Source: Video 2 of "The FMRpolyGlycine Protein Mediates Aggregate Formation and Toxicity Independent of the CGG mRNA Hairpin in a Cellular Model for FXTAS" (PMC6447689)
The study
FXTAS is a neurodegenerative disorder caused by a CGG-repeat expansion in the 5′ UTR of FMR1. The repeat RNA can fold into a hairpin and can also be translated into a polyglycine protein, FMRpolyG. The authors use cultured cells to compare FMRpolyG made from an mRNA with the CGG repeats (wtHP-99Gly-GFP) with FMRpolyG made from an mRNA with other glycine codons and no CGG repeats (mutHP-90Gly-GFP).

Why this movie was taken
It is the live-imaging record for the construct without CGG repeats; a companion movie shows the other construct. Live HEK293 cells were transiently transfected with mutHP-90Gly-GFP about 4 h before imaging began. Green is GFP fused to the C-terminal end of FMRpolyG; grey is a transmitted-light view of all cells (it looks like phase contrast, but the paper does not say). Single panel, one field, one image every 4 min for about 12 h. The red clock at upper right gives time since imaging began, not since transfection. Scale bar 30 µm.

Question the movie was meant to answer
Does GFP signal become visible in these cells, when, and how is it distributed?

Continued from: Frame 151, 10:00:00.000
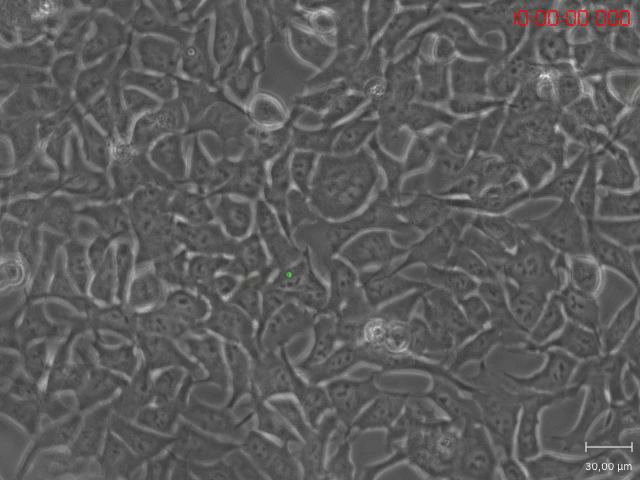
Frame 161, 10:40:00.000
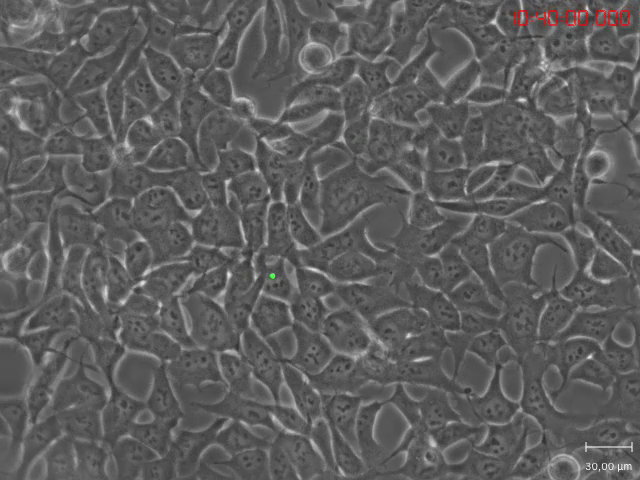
The FMRpolyG-GFP focus persists and travels with its host cell, so genuine reporter is now much likelier than a passing autofluorescent particle. It stays a single compact spot, grows from about 3 to 3.5 µm as displayed, and gains roughly half again in total signal, with its centre at the display ceiling by about 10:24. Newly made protein probably keeps joining an aggregate; focus changes could contribute. No clear diffuse halo surrounds it. From 10:24 a second cell, in the upper central sheet, shows an extremely weak diffuse patch at the limit of detection, perhaps a low soluble pool. The host stays flat and attached. The focus lies beside the nucleoli, over or near the nuclear region, but without a nuclear marker its compartment remains uncertain.

Neighbours keep cycling. The compact lower-central pair flattens by about 28 min, favouring delayed respreading over damage. A round cell at right splits by about 16-20 min and respreads within 8 more; the ball at left probably does likewise. Beside the upper gap, a ball lengthens and separates into two bodies at about 10:16-10:20, then flattens. Near the right edge, a spread cell pulls into a ball over roughly 20 min, opening bare substrate, through mitotic rounding or adhesion loss. Another at the top stays round and undivided for about half an hour.

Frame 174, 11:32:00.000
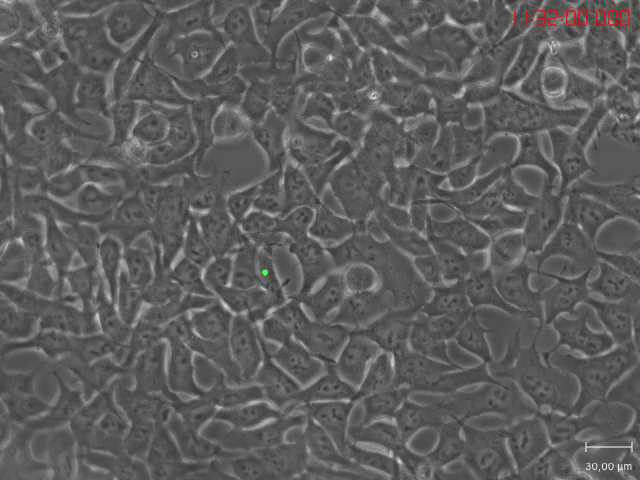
The FMRpolyG-GFP stays in a single compact focus about 15 h 32 min after transfection, now visible for at least 100 min. It is larger, about 4 µm across as displayed, with roughly a third more total signal than at 10:40, probably because new protein keeps joining a stable aggregate, though defocus can also broaden a spot. No second focus appears. The upper-central cell flickers around the detection limit, slightly plainer from about 11:16, and two flat cells just below and beside the host show equally weak diffuse tints from about 11:00-11:16. These may be low soluble pools, but none is strong enough to call with confidence. A gap opens beside the host within the last 8 min as contacts give way, yet the host stays attached and the focus shifts only a few micrometres, remaining with it. Its compartment remains unclear.

Cells without clear reporter still divide. The long-rounded cell at the top becomes two-lobed after over an hour and has flattened now, which favours slow mitosis. Right of centre, a rounded pair appears and respreads within about 12 min. The right-edge ball flattens within 8 min without visible cleavage, favouring temporary adhesion loss. Newly rounded cells right of the host and at upper right, still undivided after about 16 min, may be entering mitosis.

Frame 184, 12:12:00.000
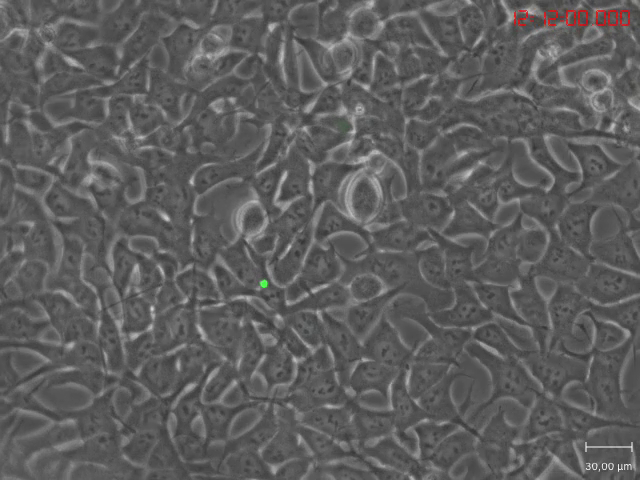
A second cell now carries weak but clearer FMRpolyG-GFP about 16 h 12 min after transfection. Its signal is a faint, diffuse patch roughly 10 µm across in the upper central sheet, plainer from about 11:52 and with a somewhat brighter centre from 12:00, unlike the compact focus in the first cell. It probably reports a low soluble pool, perhaps beginning to concentrate, although out-of-focus fluorescence could look similar. It lies beside a granular phase-bright remnant, not on it, so that debris is an unlikely source. The even weaker tints beside the host have faded to the detection limit. The first focus persists and is larger, about 5 µm across as displayed and half again brighter in total than at 11:32, so its aggregate is probably still growing, with some defocus blur. Its host stays attached; the compartments of both signals remain unclear.

Neighbours without clear reporter keep cycling. Between host and faint cell, two spread cells pull inward within about 28 min, the larger first becoming lens-shaped, then oval, probably through mitotic rounding against residual adhesions. At upper right, the cell that was already round cleaves within about 8 min and its daughters flatten; the cell beside it rounds up as this happens and cleaves about 24 min later. The round cell right of the host loses refractility without visible division, making mitosis less likely. Cells largely cover the former gap above the host, while rounding exposes new substrate.

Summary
HEK293 cells must bring plasmid into the nucleus, transcribe it and translate the polyglycine before the C-terminal GFP can report FMRpolyG. No cell showed detectable reporter through clock 09:40, about 13 h 40 min after transfection. A trace appeared in one spread cell at 09:44 and was a compact focus by 09:48. The focus brightened several-fold within 12 min, travelled with its host, and widened from about 3 µm at 10:00 to about 5 µm at 12:12 as displayed, probably as an aggregate recruiting new protein. From 10:24 a second cell showed diffuse signal at the detection limit, plainer after 11:52; a few cells near the host showed even weaker, uncertain tints.

Meanwhile the culture cycled: cells rounded, cleaved and usually respread within 10-30 min, with clear divisions from 00:16 onward and one showing chromosome bars from metaphase to anaphase at 07:20-07:44. Some round cells flattened without dividing, so rounding alone did not prove mitosis, and one shrank to a granular remnant. Crawling and contractile tension repeatedly opened and closed gaps, and proliferation with spreading turned the branching network into a nearly continuous sheet. The focus-bearing host stayed attached without obvious distress, but was followed for only about two and a half hours.

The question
The movie answers partly. GFP becomes visible, but late and rarely: one compact focus from about 09:48, some 13 h 50 min after transfection, persisting to 12:12, and one faint, diffuse cell. If the focus is genuine reporter, which its persistence and growth support, FMRpolyG can form a focus without CGG repeats in its mRNA. In rat neurons, FMRpolyG from non-CGG glycine codons also formed inclusions, but in fewer cells than with CGG repeats, 25% against 48.5% (PMC9410890). In the companion movie with CGG repeats, one focus is visible by about clock 05:44, roughly 7 h 15 min after transfection. That is earlier, but it is one focus per movie, in a much sparser field and with no check on expression, so the difference cannot be assigned to the repeats. These few cells cannot establish a typical distribution or onset. Compartment is unresolved without a nuclear marker, and focus drift and display threshold could hide weak signal.

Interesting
1. One cell shows a focus with almost no visible diffuse precursor, another diffuse signal for well over an hour without a compact focus. Condensation may need a threshold concentration or a chance seed. Low confidence, with two cells. Test with sensitive confocal imaging, inducible expression, a nuclear marker and FRAP, which would also show whether the focus is solid.

2. Round cells take about 12 min to over an hour to divide. Spindle assembly or checkpoint release may vary, perhaps through transfection stress or imaging light. The variation is clear; its cause is unknown. Test with H2B and tubulin markers, comparing untransfected, mock-transfected and unilluminated cultures.

3. Mitotic rounding sometimes coincides with nearby contacts failing, as at 03:12 and 05:56, when bridges broke and gaps reopened. Dividing cells may locally shift tension in the sheet. Moderate confidence in the coincidence, low in causation, since contacts also fail elsewhere. Test with traction-force microscopy, and by blocking mitotic entry with a CDK1 inhibitor while tracking gap opening.

